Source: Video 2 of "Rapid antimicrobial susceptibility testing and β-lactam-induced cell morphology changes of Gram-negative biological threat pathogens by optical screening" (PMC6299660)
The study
The authors grow Yersinia pestis, Burkholderia pseudomallei and Burkholderia mallei in broth with and without antibiotics in 96-well plates at 35 °C. They image the wells by time-lapse in an oCelloScope and ask whether susceptibility can be read sooner than with conventional broth microdilution.

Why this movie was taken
It shows one strain-drug combination, wild-type B. pseudomallei ATCC 23343 in broth with 16 µg/ml ceftazidime (a β-lactam, cephalosporin). By conventional testing the strain is susceptible (MIC 1 µg/ml). No fluorescent marker is described; the right panel is the greyscale image of the well. The left panel is the instrument's plot for well F6: normalized SESA value, based on the total bacterial surface area detected by contrast against the background, against elapsed time (hh:mm). The plot starts at 00:00 and runs to just over 12 h; 74 frames, so roughly 10 min apart. No scale bar is visible in the frames supplied.

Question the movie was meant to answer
What happens over time to the amount and appearance of the bacteria in this well with ceftazidime, and how does the instrument's value behave alongside?

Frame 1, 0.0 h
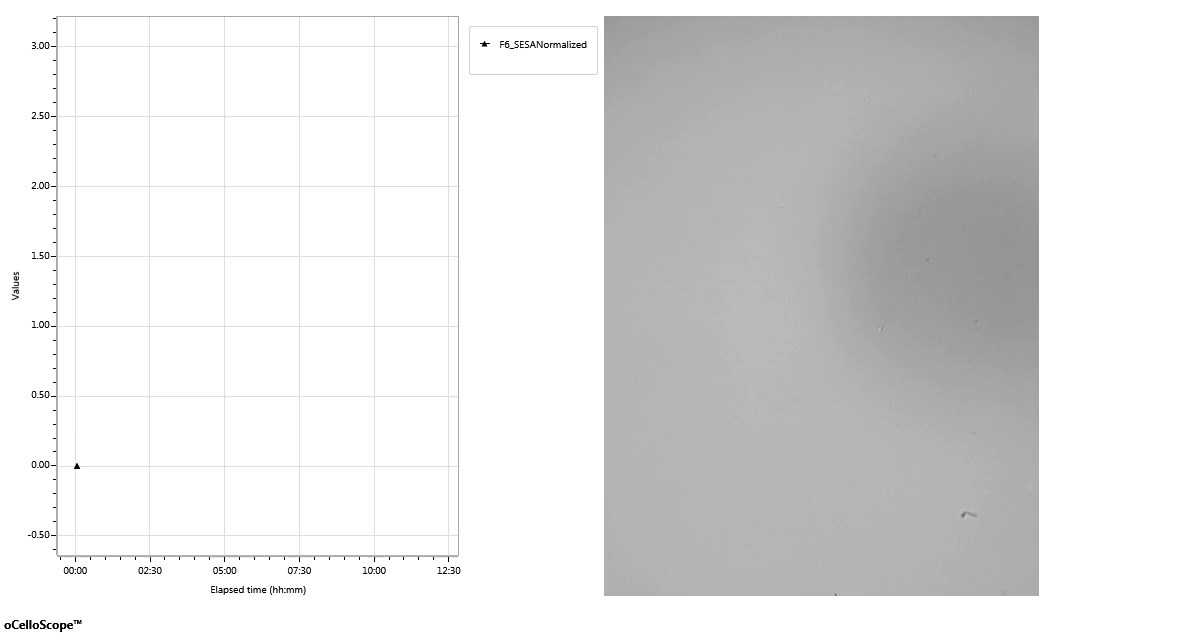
The well holds wild-type Burkholderia pseudomallei, a motile Gram-negative rod, in broth at 35 °C with ceftazidime at 16 times its MIC. Such a rod normally lengthens by inserting peptidoglycan along its side wall, then splits when the division machinery builds a septum, whose cross-linking depends on the transpeptidase PBP3. Ceftazidime crosses the outer membrane and acylates penicillin-binding proteins. PBP3 is known from other work to be its critical target in this species, while the chromosomal β-lactamase PenA gives little protection in a susceptible strain.

Blocking septation does not immediately stop growth, so cells may elongate into filaments and gain area before their walls fail. The experiment therefore asks whether bacterial surface area, which SESA reports, tracks killing faithfully or is temporarily raised by drug-induced elongation.

At time zero the population is sparse: the broth is almost clear, with only a few scattered specks and one larger curved object that could be debris or a clump. Individual rods cannot be confidently resolved at this magnification, and no filaments are recognisable. SESA sits at 0.00, the normalized baseline, so it does not mean that cells are absent. Drug binding may already have begun, but nothing here shows a response yet.

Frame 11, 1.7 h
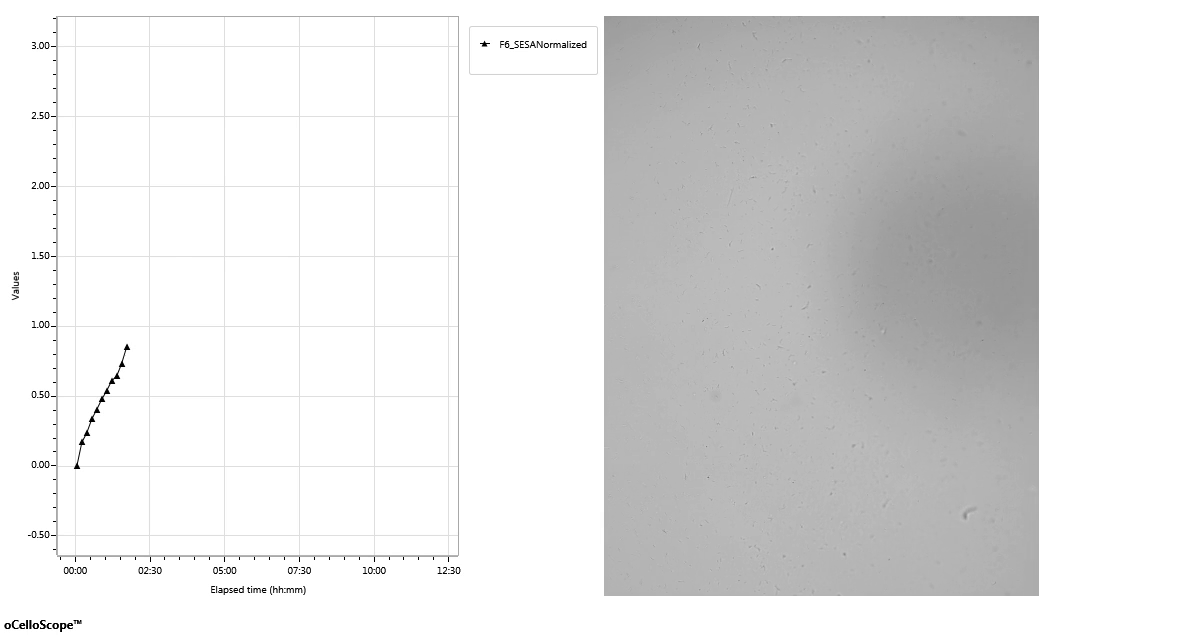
The bacteria are still gaining detectable area nearly two hours into exposure, so 16 µg/ml ceftazidime has not yet stopped biomass accumulation. SESA climbs from 0 to about 0.85 without a fall. It follows roughly the base-10 logarithm of the area the bacteria cover in the images, so this is about a seven- to tenfold gain, and the nearly straight climb means area is doubling about every 40 minutes. Many more small specks now dot the well, and some are slightly elongated.

The sharp first step, about 0.17 within ten minutes, is too quick for growth at that rate alone. The paper's untreated well of the same strain makes a similar step, so it is not a drug response; cells settling into the focal plane could explain it. The steadier rise that follows fits growing cells better. If PBP3 is already acylated, side-wall synthesis could still lengthen rods that cannot complete a septum, bringing more of them above the contrast threshold. Residual division or continued settling could also add specks, and the number of visible specks is about the same in the untreated well.

No long filaments, bulging or lysis are recognisable yet. At this stage, rising area therefore cannot be read as resistance. The larger curved object stays in place without obvious growth, which favours debris.

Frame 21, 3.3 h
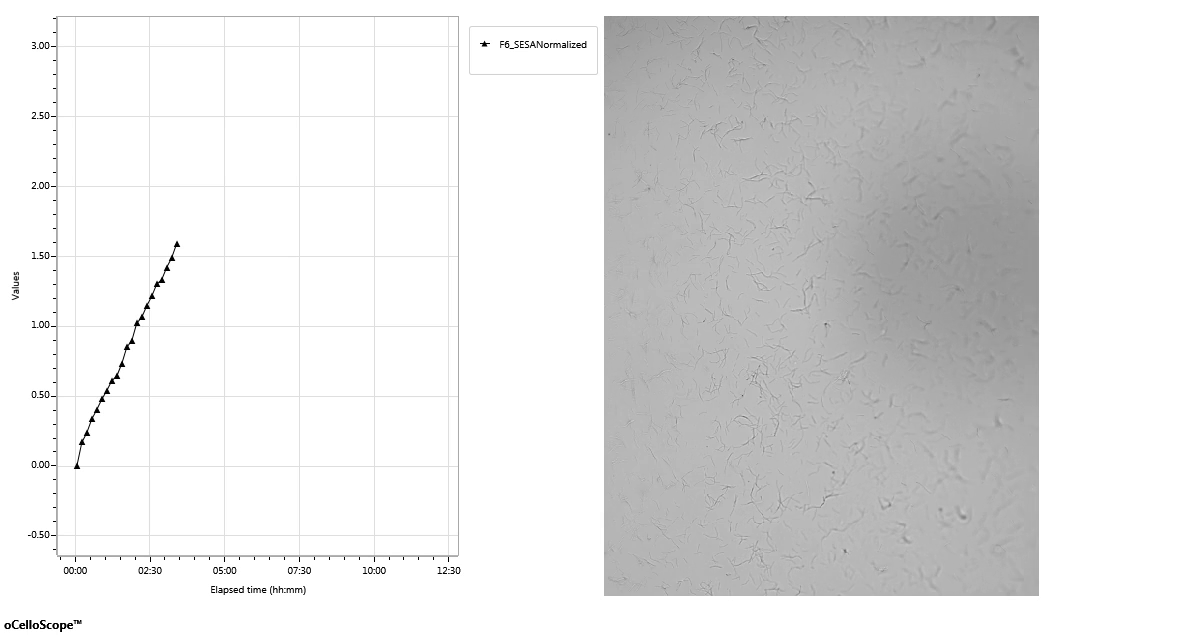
The bacteria have become filaments: they keep growing but many no longer separate into short rods. Elongation begins to show at about 2 h, is clear by 2.5 h, and by 3.3 h the cells form thin, often bent threads across the well. In the paper's untreated well of the same strain, the specks are still short or gathered in small clumps at 3.3 h, so the lengthening is a response to the drug. It is the response expected if ceftazidime has acylated PBP3, stopping septum completion while side-wall synthesis continues. Individual septa are not resolved, so chains of unseparated cells remain possible, and apparent branches are probably filaments crossing or touching.

SESA rises from about 0.85 to 1.59 without a plateau, so the instrument scores filament growth as a gain in area, now roughly fortyfold since the start. The slope stays at 0.40–0.45 per hour, a doubling about every 40–45 minutes, and the untreated well climbs just as fast, reaching 1.45. Blocking division has thus not visibly slowed growth, and area gives no sign of susceptibility, whereas shape already shows a drug effect. No clear bulging or loss of cells is visible, so most walls are probably still intact.

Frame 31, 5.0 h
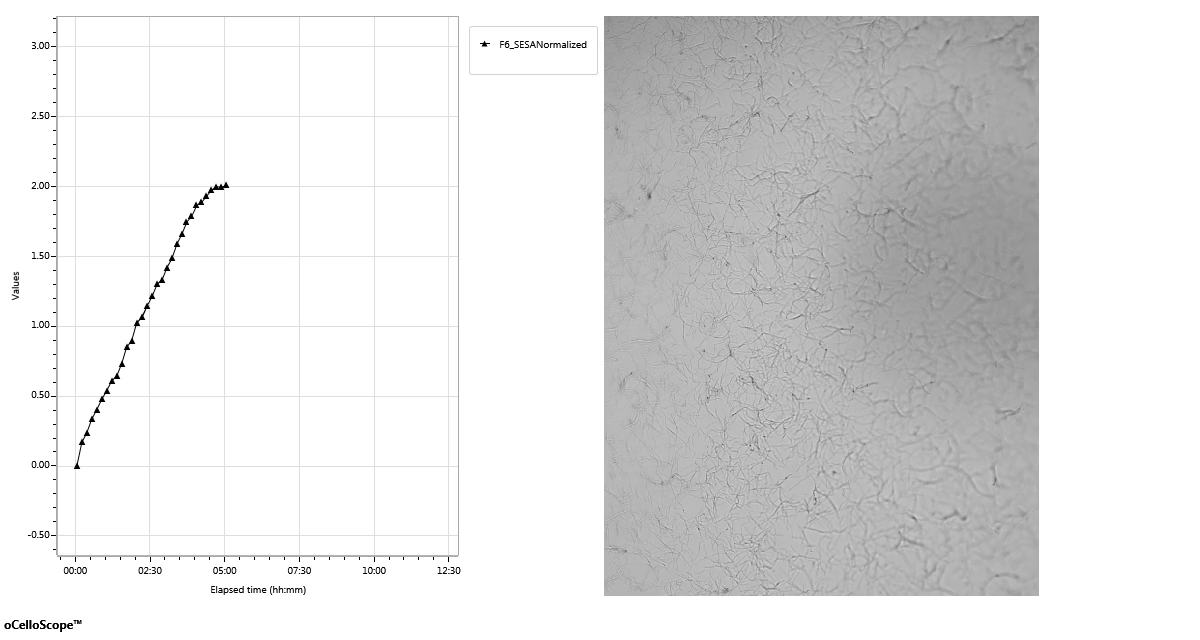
The filaments keep lengthening into a loose mesh of long, bent threads, but the gain in detectable area has nearly stopped by 5.0 h. SESA climbs at about 0.45 per hour until roughly 4 h, slows, then moves only from about 1.97 to 2.01 over the last half hour, a gain of about a tenth in area where a doubling had taken 40 minutes. Sustained elongation without a return to short rods strengthens the case that ceftazidime is blocking septation while side-wall synthesis continues.

Compact dark bodies now appear on and between the threads, rising about threefold in number since 4 h. They could be local bulges or spheroplasts where the wall is giving way, or tight tangles; at this resolution these look alike.

The plateau has several possible causes. Filament growth may be slowing as damage to wall synthesis accumulates, or early lysis may be offsetting it. The instrument may also be running out of uncovered area, because threads and their blurred images now reach across most of the field. The paper's untreated well, whose bacteria are still multiplying, bends at almost the same time and value (2.02 at 5.0 h). The flattening therefore cannot be called killing, or even a drug effect, from the curve alone.

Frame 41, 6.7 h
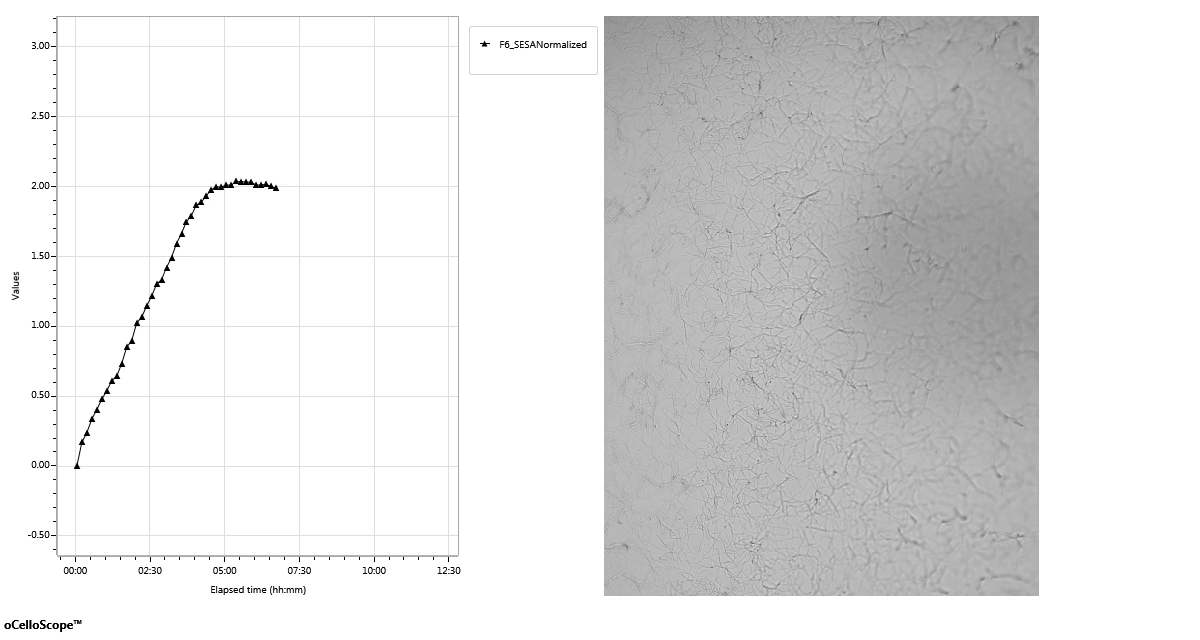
The filaments have stopped making a net gain in detectable area. SESA creeps to a maximum of about 2.04 near 5.3 h, holds for about half an hour, then slips to about 1.99 by 6.7 h. On its logarithmic scale that is a loss of about a tenth of the area, still small but more than the scatter between readings.

The SESA plateau alone does not show arrest, since the paper's untreated well also holds near 2.05 over this interval. The wells differ in what lies behind the number: the untreated broth is visibly darkening as bacteria multiply, whereas this one is not. Crossing filaments are therefore not hiding vigorous growth, and exhausted nutrients are unlikely because untreated cells go on growing past this point. The threads still shift until about 6 h, then settle into a lasting layout.

The compact dark bodies reach their greatest number near 5.5 h, and many then disappear while others form. If they are bulges or spheroplasts, their turnover would mean local wall failure and lysis, but single bursts are not resolved. More probably than not, sustained PBP inhibition is now limiting elongation while some filaments leak or lyse. Lysed cells can persist as pale ghosts, so a loss of contrast could lower SESA while the threads remain.

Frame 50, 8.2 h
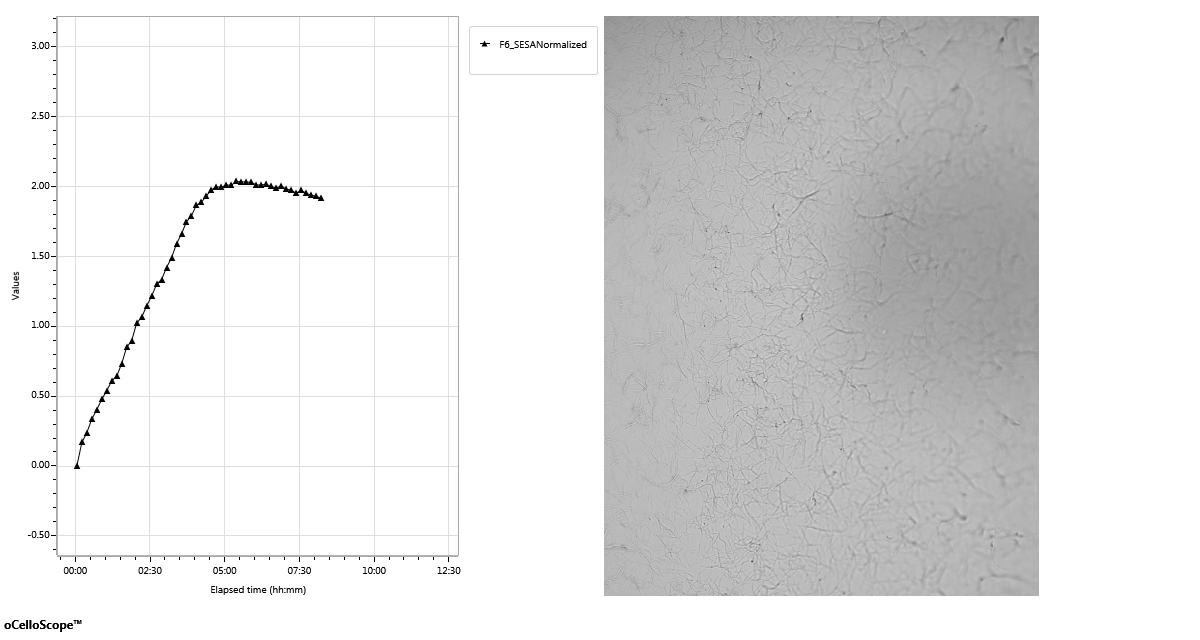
The filaments are now slowly losing detectable area, so damage probably outpaces whatever growth remains. SESA continues down from about 1.99 to 1.92. Single readings wobble, but the decline has now lasted well over two hours, which makes the small drop noted at 6.7 h look like the start of a real trend. Because SESA is close to a logarithm, the fall since the peak means that roughly 15–25% of the area has gone. The broth is not darkening, so this is not the crowding that flattens the curve in the untreated well.

The mesh keeps its layout, yet many of its threads look fainter and thinner, and only about half of the compact dark bodies seen near 5.5 h remain. Fading in place is what leaky or lysed filaments would do: once the weakened wall gives way, cytoplasm escapes and refractive contrast falls, but the envelope can remain as a ghost. Slight settling or focus drift could also pale the threads, and individual bursts are not resolved. In other ceftazidime-susceptible strains of this species, filaments either persist or turn into spheroplasts and lyse from about 8 h (PMC7364477).

The slow fall, about an eighth as steep as the earlier rise, suggests that filaments fail gradually and not all at once. No short rods reappear in visible numbers, so there is no sign of resumed division. Because ghosts may still be counted, SESA probably understates any loss of viability.

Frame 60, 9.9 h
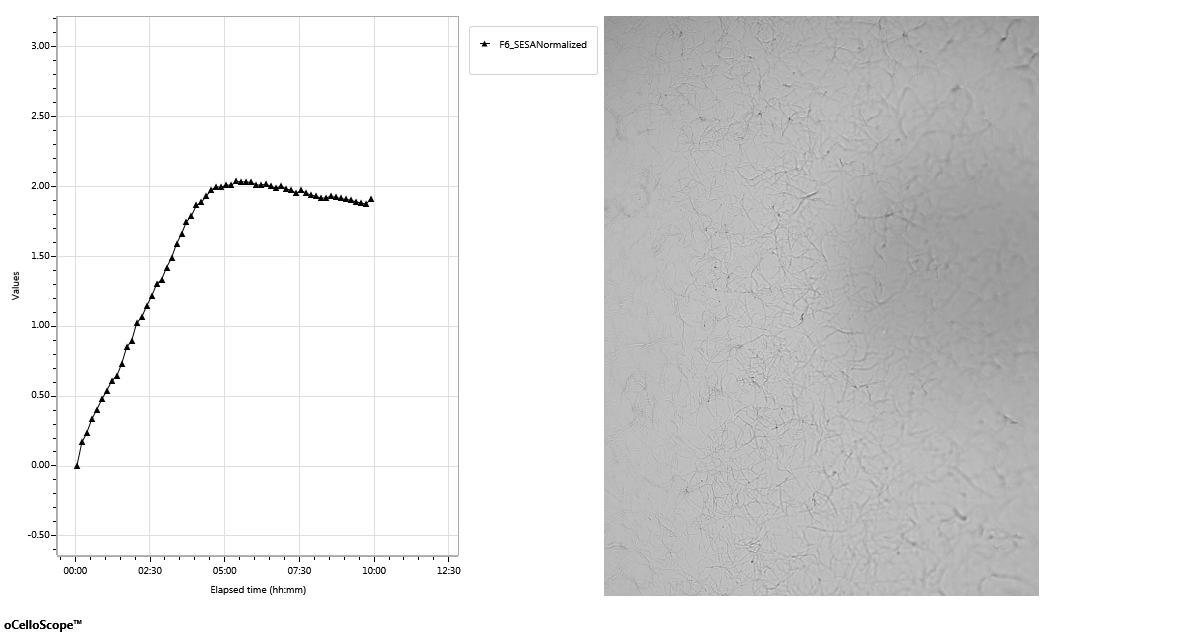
The filaments remain arrested and go on losing detectable area a little more slowly. SESA drifts from about 1.92 to 1.87 by 9.7 h, then steps back to about 1.91. That last step is a single reading with no visible change in the threads, so it is not evidence of regrowth.

The threads keep their positions while paling slightly further, compact dark bodies continue to dwindle, and no new short rods or extending tips are recognisable. If PenA had destroyed enough ceftazidime, or a resistant subpopulation were expanding, dividing rods and a sustained rise would be expected by now. In the paper's resistant strain 1651 at the same drug concentration, SESA is still rising at this time and small particles fill the field with few long threads left. Neither sign appears here.

Probably most filaments have stopped synthesising wall, and many may be dead or leaking, but their envelopes persist and still count as area. Intact but growth-arrested filaments would look similar, so a viability test would be needed. On SESA's near-logarithmic scale, roughly a quarter of the peak area has gone, a larger loss than the nearly flat curve suggests. SESA is still a poor measure of killing here, and it is a poor record of arrest too, because the untreated well sits near 2.1 while its broth keeps darkening.

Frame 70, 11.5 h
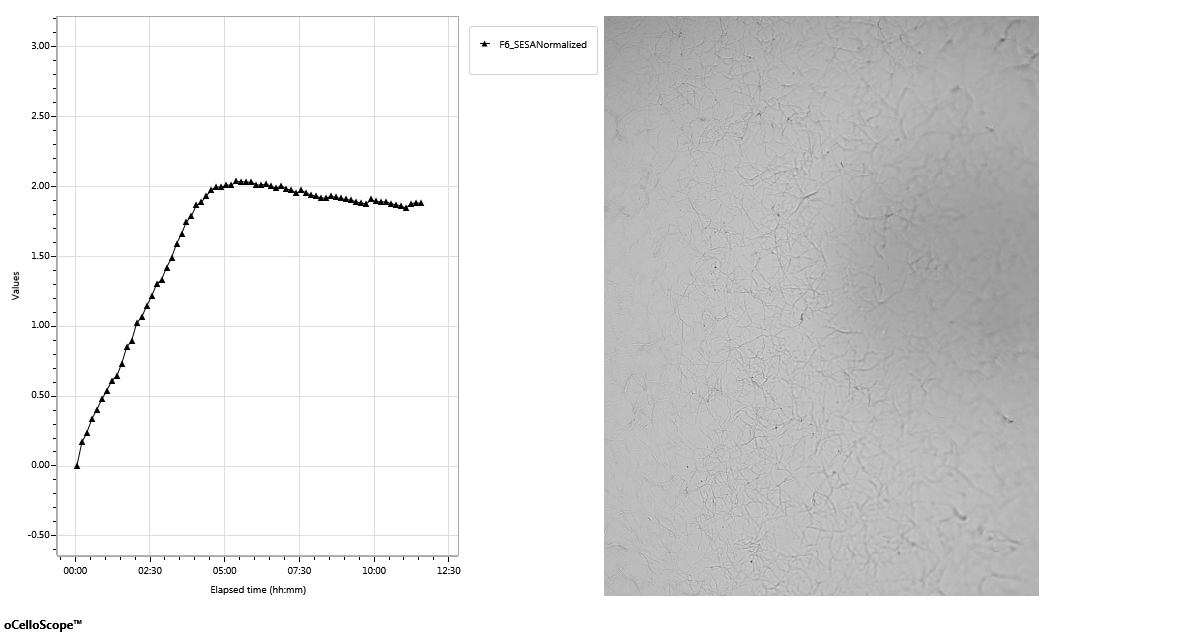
The filaments stay arrested, with no net growth and only a marginal loss of detectable area. SESA slides from about 1.91 to 1.85 by 11.0 h, then returns to about 1.88. The step up at 9.9 h faded within the next hour, which supports reading it as scatter, and the latest rise is no larger. Since 8.2 h the net loss is only about 0.04, less than a tenth of the area, so the decline has slowed compared with the preceding hours.

Most of the same threads can still be traced in the same places, paler than before, without visible fragmentation, new tips or emerging short rods. If many filaments are dead, their envelopes are probably holding together, with too little further autolysin activity to break them up. Living but arrested filaments remain possible.

Either way, SESA stays far above its starting value although expansion ended around 5 h. In the paper's untreated well, SESA is now nearly the same, about 1.9, although that broth has turned dark with growth. For this susceptible strain, the filament shape and the clear broth are therefore more informative than the curve.

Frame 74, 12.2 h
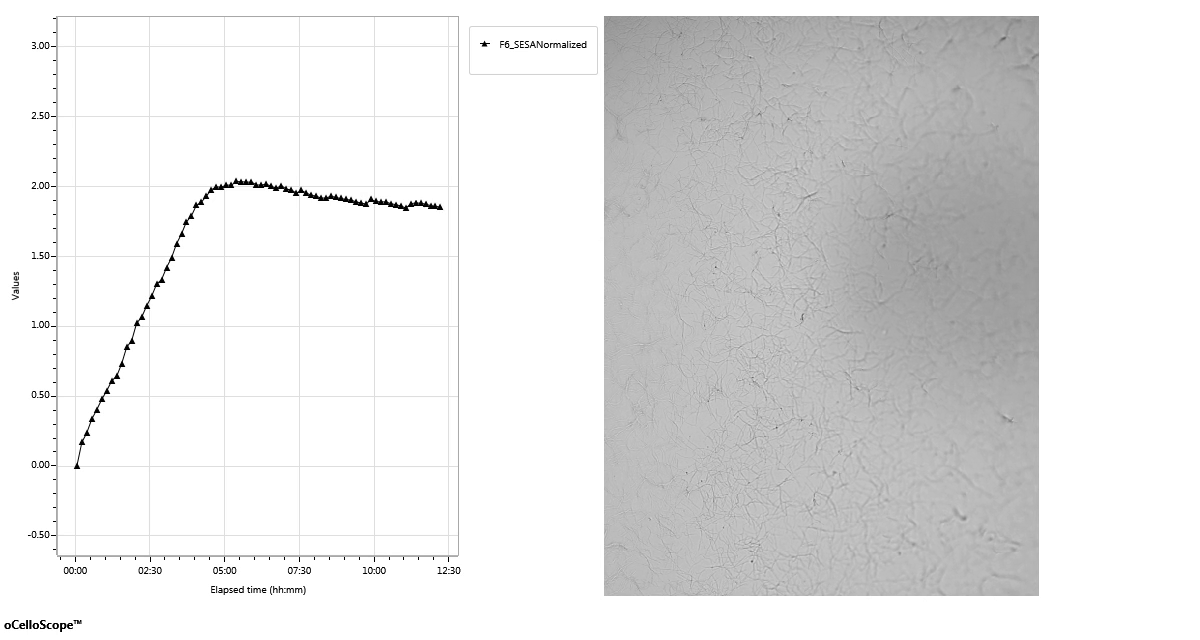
The filaments stay arrested to the end of the recording. SESA slips from about 1.88 to 1.86, within its recent scatter, so the small rise before 11.5 h did not develop into regrowth. The same bent threads hold their positions with the few compact dark bodies that remain, and no extending tips, visible fragmentation or emerging short rods appear.

Over the whole movie, the bacteria elongated for about 5 h and then stopped, consistent with ceftazidime blocking septation first and growth later. The compact dark bodies that gathered near 5–6 h have mostly gone, and the threads have paled. About a quarter to a third of the peak area has been lost, which fits gradual leakage and some local lysis from filaments whose envelopes persist, but whether they are dead remains untested.

No resistant outgrowth is visible within 12 h, although rare survivors could be missed. SESA ends at almost the same value as in the paper's untreated well, where growth has turned the broth dark, so the curve's end point alone would not tell the two apart.

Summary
*B. pseudomallei* grows by inserting side-wall peptidoglycan and divides by building a septum, which depends on PBP3, ceftazidime's known critical target in this species (PMC6045580). With septation blocked, a rod can keep elongating.

At 0 h the broth held only scattered specks. Detectable bacteria increased at once, partly perhaps by settling; elongation showed from about 2 h and was clear by 2.5 h. At 3.3 h thin, bent filaments crossed the well, and SESA had reached 1.59. Filaments lengthened into a loose mesh while SESA slowed after about 4 h and peaked near 2.04 at 5.3 h. Compact dark bodies, possibly bulges or spheroplasts, multiplied among the threads to a maximum near 5.5 h, then mostly disappeared.

Net expansion then stopped. SESA fell slowly to about 1.92 by 8.2 h and 1.86 by 12.2 h, as threads paled but the mesh kept its layout from about 6 h. No wholesale lysis, fragmentation or return of short rods followed, and the broth did not darken. The sequence fits blocked division, then arrested growth, probably with gradual leakage and local lysis. PBP3 inhibition is inferred, and death was not measured.

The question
The movie answers this clearly for area and appearance, and the answer is a warning about the curve. The bacteria change from sparse specks (0 h) to filaments (3.3 h) and then a persistent, fading mesh (6.7, 9.9 and 12.2 h). SESA rises steeply for about 4 h, plateaus near 5 h and declines slightly. It follows roughly the logarithm of covered area, so the peak is about a hundredfold gain and the final drop of 0.18 a loss of about a quarter to a third.

In the paper's untreated well of this strain, SESA climbs at the same 0.45 per hour, bends near 5 h at about 2.05 and ends at 1.89, although that broth turns dark with growth. The curve therefore does not show susceptibility here: filament elongation counts as growth during the rise, and crowding probably hides further growth in the untreated well. What separates the wells is shape, from about 2–2.5 h, and later whether the broth darkens. SESA does not count cells or viability.

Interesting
1. Area doubles about every 40 minutes while specks become filaments, as it does without drug. Biomass growth may continue at full rate when division fails. Confidence is moderate, because settling and focus also affect area. Track single-cell length and width with and without drug, with a membrane dye to reveal septa.

2. Filaments stop expanding near 5 h, while untreated cells grow on in the same broth. Wall damage may accumulate, or additional PBPs may become inhibited; compact dark bodies peaking at this time would fit local wall failure. Confidence is high for the arrest and low for its cause. Image at higher magnification to identify these bodies, follow new wall with fluorescent D-amino acids, and measure PBP occupancy and remaining drug.

3. Threads persist in place for about six hours after arrest, steadily paling. They could be ghosts that autolysins fail to dismantle, or living, arrested filaments; immobility in a motile species could reflect lost motility, entanglement or attachment. Confidence is high for persistence and low for viability. Combine a membrane-integrity dye with plating and drug washout, imaging whether filaments divide again, and film at short intervals for motility.

